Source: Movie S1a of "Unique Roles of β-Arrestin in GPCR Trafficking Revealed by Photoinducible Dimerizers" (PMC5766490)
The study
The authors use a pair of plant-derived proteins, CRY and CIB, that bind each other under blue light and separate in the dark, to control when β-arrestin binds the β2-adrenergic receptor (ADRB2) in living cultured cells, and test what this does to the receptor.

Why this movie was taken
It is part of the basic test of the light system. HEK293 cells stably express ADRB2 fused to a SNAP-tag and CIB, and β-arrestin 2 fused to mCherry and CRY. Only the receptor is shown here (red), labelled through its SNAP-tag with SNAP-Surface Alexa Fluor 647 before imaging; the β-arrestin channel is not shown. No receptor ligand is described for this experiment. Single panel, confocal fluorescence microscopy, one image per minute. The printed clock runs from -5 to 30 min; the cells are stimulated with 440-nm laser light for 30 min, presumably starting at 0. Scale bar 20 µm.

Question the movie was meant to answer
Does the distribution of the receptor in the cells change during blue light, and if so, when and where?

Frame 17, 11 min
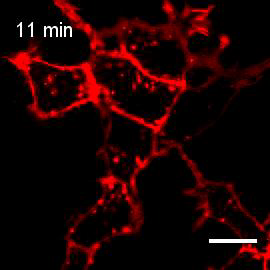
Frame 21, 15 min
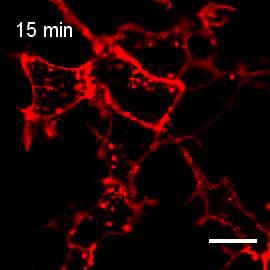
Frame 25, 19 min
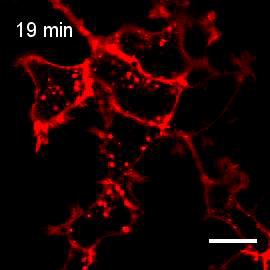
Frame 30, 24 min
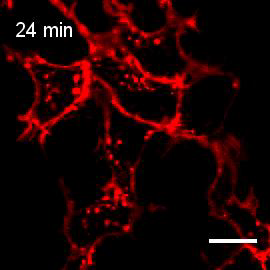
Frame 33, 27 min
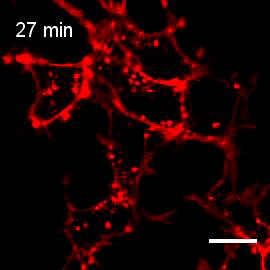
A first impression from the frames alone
Endosomes stay in packed groups near the contacts, possibly tethered by the light tool itself. The central cell keeps a compact group of puncta under its upper contact, and the leftmost cell keeps a row of large bodies parallel to its contact for 15 min or more. Early endosomes usually move along microtubules and disperse or move inward. These membranes should carry CIB facing the cytosol and recruit CRY on β-arrestin. CRY2 is known to self-associate in blue light, and CRY2-CIB pairs have been used deliberately to aggregate vesicles. CRY oligomers could therefore glue endosomes to one another or to receptor-rich plasma membrane. Simple confinement of cytoplasm between nucleus and membrane is an ordinary alternative.

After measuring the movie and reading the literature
Grouped receptor endosomes beside nuclei; tethering untested
In both cells examined, receptor-filled compartments stay grouped in the strip of cytoplasm between the nucleus and a cell contact, but gluing by the light tool was not tested in these cells and an indirect light-off test in other cells gave no clear sign of it.

The decisive tests cannot be run: these cells have no dark phase, no agonist comparison and no seconds-scale imaging. The cause of the grouping is therefore untested here, and what follows is partly indirect.

When blue light brings beta-arrestin to the receptor, endosomes form. The first reader saw them stay grouped near contacts in two cells. Persistence is confirmed in 2 of 2: the central cell shows 5-8 puncta in 20 of 20 frames (14-33) with a nearly fixed centroid, the leftmost cell 2-6 bodies in 19 of 19 frames (18-36). Whether the same bodies remain is unknown, and left-row counts are no lower in frames 10-15. No duplicated frames or bleaching explain it.

The arrestin movie reveals the nuclei. In 2 of 2 cells the group lies between nucleus and contact, several micrometres inside the membrane. Both sites differed before light: the central strip was more granular in arrestin, and the leftmost cell already held an arrestin body. The simplest reading is an ordinary juxtanuclear vesicle zone, about 65% likely; no organelle marker proves it.

'Packed' is not established. Whole-field neighbour counts were 0.52-1.22 of chance in 8 of 8 frames; simulated clumps read above 4. Within cells, nearest-neighbour tests were never significant, but overall spread was smaller than chance at p under 0.05 in 4 of 18 left and 1 of 19 central frames, and below the null mean in 17 of 18 left frames. The detector misses puncta in dense groups, so these tests are weak.

Movie S2, different cells, has a light-off phase. Arrestin spots fell from 134 to 51 in 12 min. Receptor grouping did not fall: 0.79-1.66 in light, 0.81-1.46 in dark, with 1 of 6 and 1 of 12 frames above z of 2.5. Pattern persistence gave a mixed answer: it rose early in the dark, then at two-minute lag fell to 0.35 from 0.45 in light, the direction release would give. Without a positive control this neither proves nor excludes tethering.

The paper pictures this field in Fig. 2a and notes that CRY and CIB oligomerise; I found no discussion of grouping. Its anchored-CIB control gained no spots in 120 min, but has few endosomes to glue. Supplementary Fig. 2 was read only as text. The nearest opened paper shows that early endosomes normally make short moves with pauses and that dynein carries them inward. CRY2 clustering on membranes is also published.

Verdict: persistence seen, packing unproven, tethering not supported and not excluded. The remaining lead is one cell whose arrestin inclusion might capture receptor endosomes.

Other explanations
1) CRY oligomers glue endosomes together or to plasma membrane, about 12%. For: CRY2 clusters strongly when recruited to ER membrane through CIB1 (PMC5601944); authors say CRY/CIB should oligomerise; bodies carry both proteins; left-cell spread below null mean in 17 of 18 frames. Against: chance-level neighbour counts, no fall of grouping in S2 dark, bodies several um inside the contact. Myr-Venus-CIB plus ArrestinCRY gains no spots over 120 min, n = 5 cells, but has few endosomes to glue. 2) Capture at a pre-existing ArrestinCRY inclusion, 1 of 2 cells only, about 13%. For: the body precedes light and the row forms beside it. Against: a juxtanuclear site explains the same place; capture itself was not tested. 3) Chance placement of few puncta in narrow cytoplasm, about 8%: agrees with most nearest-neighbour tests, but not with the group staying in one part of the central cell in 20 frames. 4) Membrane folds or compression, about 2%: bodies are round and in both channels, and Dyngo4a blocks spots.

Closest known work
Nearest: PMC3167862 (passages opened): Rab5 early endosomes mainly move short distances with pauses, and dynein drives 85-98% of long inward moves. Same: partly stationary, inward-going endosomes are normal. Differs: HeLa and RPE cells, no optogenetics, fast imaging. For the rival: PMC5601944 (passages opened), CRY2 clustering after CIB1 recruitment to ER membrane, flagged as unwanted; different membrane. PMC9763335 (passages opened): CRY2olig clusters synaptic vesicles in light, by design; soluble CRY2 with CIBN on vesicles did not reduce transmission in worms. PMC5482817 (passages opened): little cytosolic clustering of mCherry-CRY2PHR. PMC6406598 (passages opened) cites Nguyen 2016 on Rab oligomerisation; that original was not found. Left as new: at most, a possible capture of receptor endosomes by an arrestin inclusion in 1 cell, untested.

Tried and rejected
Nearest neighbours against full-frame randomness: contaminated by membrane spots, values 0.73-1.01 throughout, and lowest (0.78-0.83) before light-driven spots and late in dark; only its spot counts are used. Per-cell watershed null: missed dense puncta, leaking masks; used only with that caution. Pattern correlation as mobility: mixes drift, new vesicles and motion, no positive control; mixed direction, no conclusion. Left-row counts give no onset. S3b has no receptor channel.

